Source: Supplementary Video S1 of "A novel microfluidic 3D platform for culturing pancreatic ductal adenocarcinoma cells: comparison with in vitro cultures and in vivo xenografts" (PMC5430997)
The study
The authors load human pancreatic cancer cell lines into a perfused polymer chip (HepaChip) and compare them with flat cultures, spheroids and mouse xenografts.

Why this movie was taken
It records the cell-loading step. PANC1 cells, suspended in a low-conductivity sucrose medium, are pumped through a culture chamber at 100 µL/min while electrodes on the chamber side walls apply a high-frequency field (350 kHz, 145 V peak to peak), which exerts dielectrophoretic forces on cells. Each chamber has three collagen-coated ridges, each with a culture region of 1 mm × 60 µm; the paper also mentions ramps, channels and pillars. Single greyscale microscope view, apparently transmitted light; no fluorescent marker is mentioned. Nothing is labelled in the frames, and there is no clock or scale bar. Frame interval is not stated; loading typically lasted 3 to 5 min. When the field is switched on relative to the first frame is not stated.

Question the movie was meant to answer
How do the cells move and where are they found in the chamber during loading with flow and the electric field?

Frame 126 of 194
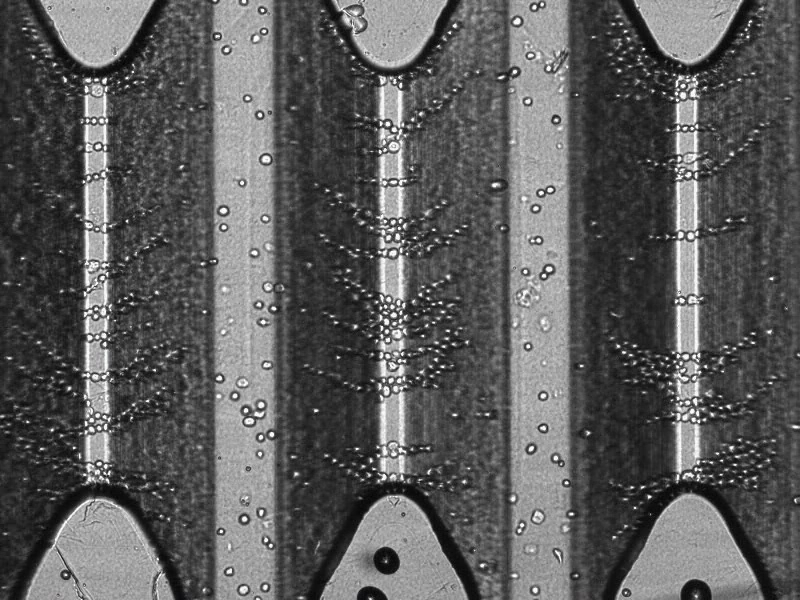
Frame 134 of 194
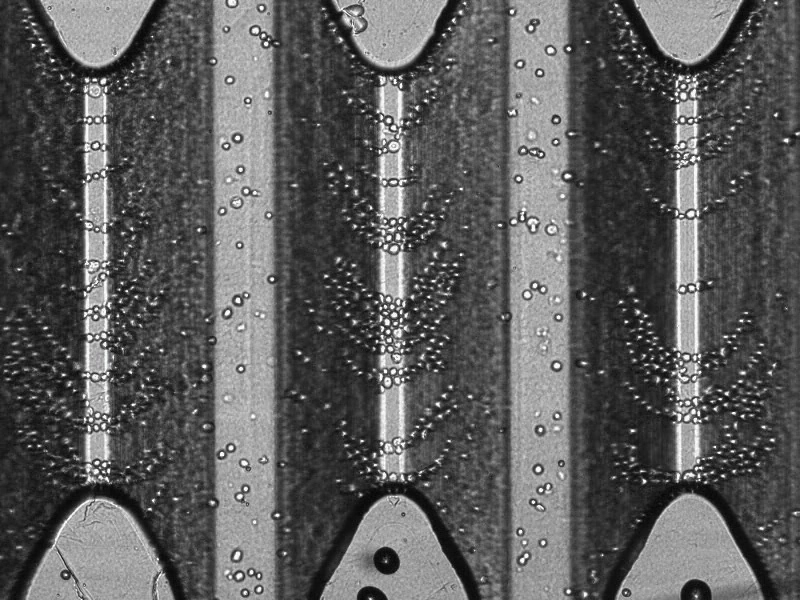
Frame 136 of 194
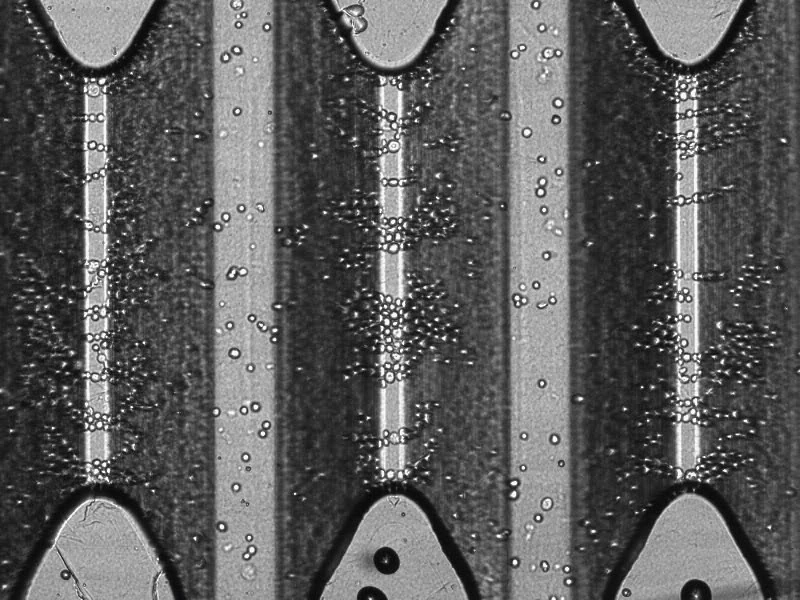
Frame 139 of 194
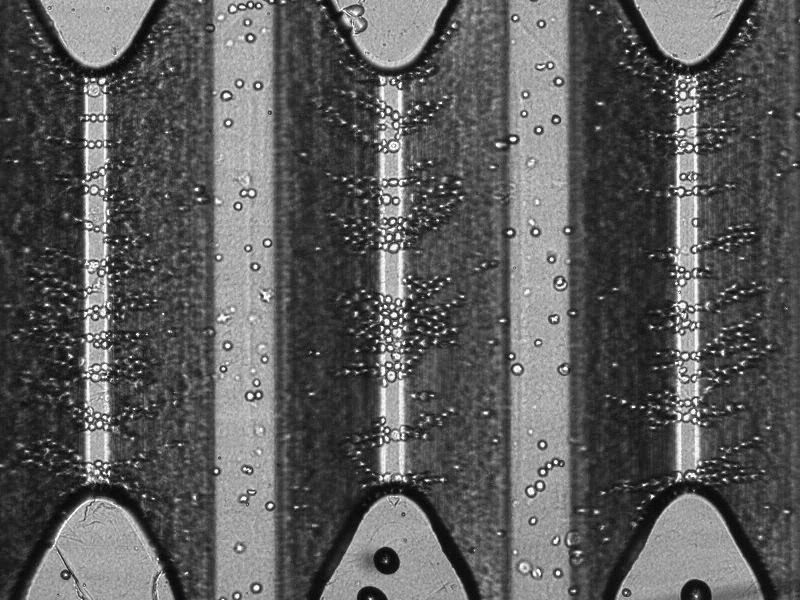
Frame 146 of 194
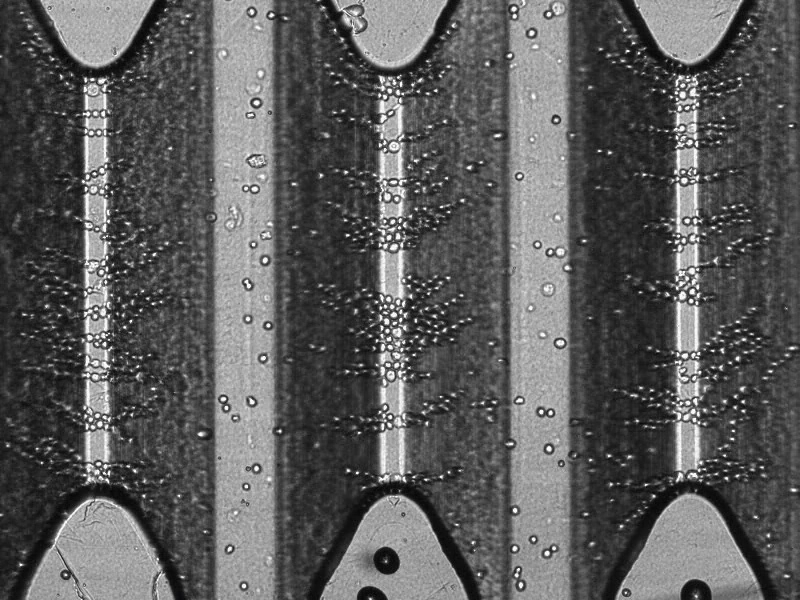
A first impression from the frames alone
A brief loss of attraction reseeds a nearly bare stretch of ridge. Seen: before the loosening, the middle of the right ridge held only a few rows while many cells sat in ramp arms (126-133). Arms opened into loose clouds at 134. By 136-139 new short rows stood on stretches that had been nearly empty, and packed cores elsewhere kept their places. Inference: the interruption, probably a drop in the field, let stored ramp cells drift and be recaptured at new sites. A short release may therefore act like annealing, evening out loading and moving cells from ramps to the culture strip. The background describes continuous loading and no such effect.

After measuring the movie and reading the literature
Brief loosening refills a bare ridge stretch
Partway through loading, the chains of cancer cells on all three ridges came loose together for a few frames and were then recaught, and new cells, at least some probably from the neighbouring ramps, filled a nearly bare stretch of one culture strip, but the strips did not become lastingly more even.

What is not tested comes first. The field was not recorded, no cell was followed from ramp to strip, and nothing shows how loading would have gone without the event. A drift test gave a downstream shift in only 1 of 4 ramp blocks, too weak to rely on.

What is seen is one event on 3 of 3 ridges. PANC1 cells had gathered as rows across the collagen strips, with chains over the ramps. Between frames 132 and 137 the chains came loose together: ramp images lost correlation, to 0.12-0.20 from a usual 0.64-0.83. Arms swung downstream and opened into clouds, while existing strip rows mostly kept their places.

A flow surge would have sped up the channel cells. Their displacement was about 0.96 in relative units over four event pairs, against 1.01 before and 1.02 after, once two alternating frame intervals were allowed for. A brief drop in the effective field, perhaps partial, fits best, but is inferred.

Then cells landed on the strips. On the right ridge, occupied length rose from 0.42 to 0.60 in six frames, the largest rise after frame 30; a later gain of 0.131 needed no loosening. Strip spots rose by 22, 18 and 13 on the right, middle and left ridges, against a usual one or two.

Where they came from is only partly answered. In one right-ridge box the left-ramp cloud fell from 29 to 14 while the strip rose from 7 to 21, and the ramps upstream lost cells. On the middle ridge the near ramp lost 11 as the strip gained 11. The left ridge shows no such offset, and whole-ridge counts rose on all three. Ramp cells probably supplied many of the new cells on the right; upstream or fresh cells, or easier counting, also contribute.

The annealing claim mostly fails. Evenness rose clearly on 1 of 3 ridges, from 0.84 to 0.95. That ridge's longest gap, 58 pixels before, was 42 after, but 61 by frame 150 and 72 by frame 170. The on-strip share rose by about 0.02 on two ridges, fell on the left, and then fell on all three. Only the right strip stayed ahead of its earlier trend to frame 192.

I found no interruption in the text searched, Figs 3 and 4, or Fig. S1. The nearest paper opened, PMC8155009, uses cyclic fields to anneal colloids. What remains is a modest cell-loading case of that kind; deliberate pulses against continuous loading would decide its use.

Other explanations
Flow surge: would sweep arms downstream. Against: channel displacement unchanged or about 5% lower. About 0.07.
Dropped frames or a splice: against, channel displacement stays in its two usual classes and old rows are continuous. About 0.01.
Avalanche of overlong chains under a steady field: against, 3 separate ridges loosen together, short chains included, and heavier loads at 185-194 do not collapse. About 0.07.
Capture of fresh or upstream cells only: against, strip gain exceeds the usual and matches local ramp loss on the right (one box) and middle. For, whole-ridge totals rise on all 3 ridges, the left ridge shows no offset, and a later gain of 0.131 needed no loosening. As sole cause about 0.2; as contributor likely.
Conductivity change or a bubble at an electrode: a version of the field drop that the pixels cannot separate.

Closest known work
Nearest opened: PMC8155009 (by keyword), cyclic AC field on/off anneals colloidal crystal monolayers. Same: release and recapture reorganise field-assembled particles. Differs: colloids, thermal diffusion, crystal order, many cycles. Left as new: living cells under flow, one unplanned event, transient refilling of one bare stretch.
PMC4094478 (opened by keyword): MDA-MB-231 cells form dipole chains at DEP electrodes that compete with trapping; static liquid, no interruption in the passages read.
PMC5371777 (opened by keyword): AC field chaining of algae; no release-recapture passage found.
PMC9921439 (not opened, abstract): magnetic field pulses anneal 2D colloids.
PMC12006858 (not opened, abstract): trimers assemble and disassemble by switching voltage.
PMC9863554 (not opened, abstract): trapping and release by AC DEP.

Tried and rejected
Per-frame channel speed first looked erratic; it proved to be two alternating frame intervals, folded by 1.5; folded values outside both classes are failed fits. Ramp brightness spiked during loosening and was replaced by spot counts. A first channel script failed. Frames 72-80 and 187-194 showed no comparable loosening. Block matching of ramp drift failed in 3 of 4 blocks, and its comparison frames (5-11, sparse cells, 0.44-0.57) were not a proper null. Cell tracking through 134-136 was not attempted because displacement exceeds spacing. Whole-ridge balance did not support ramp origin.

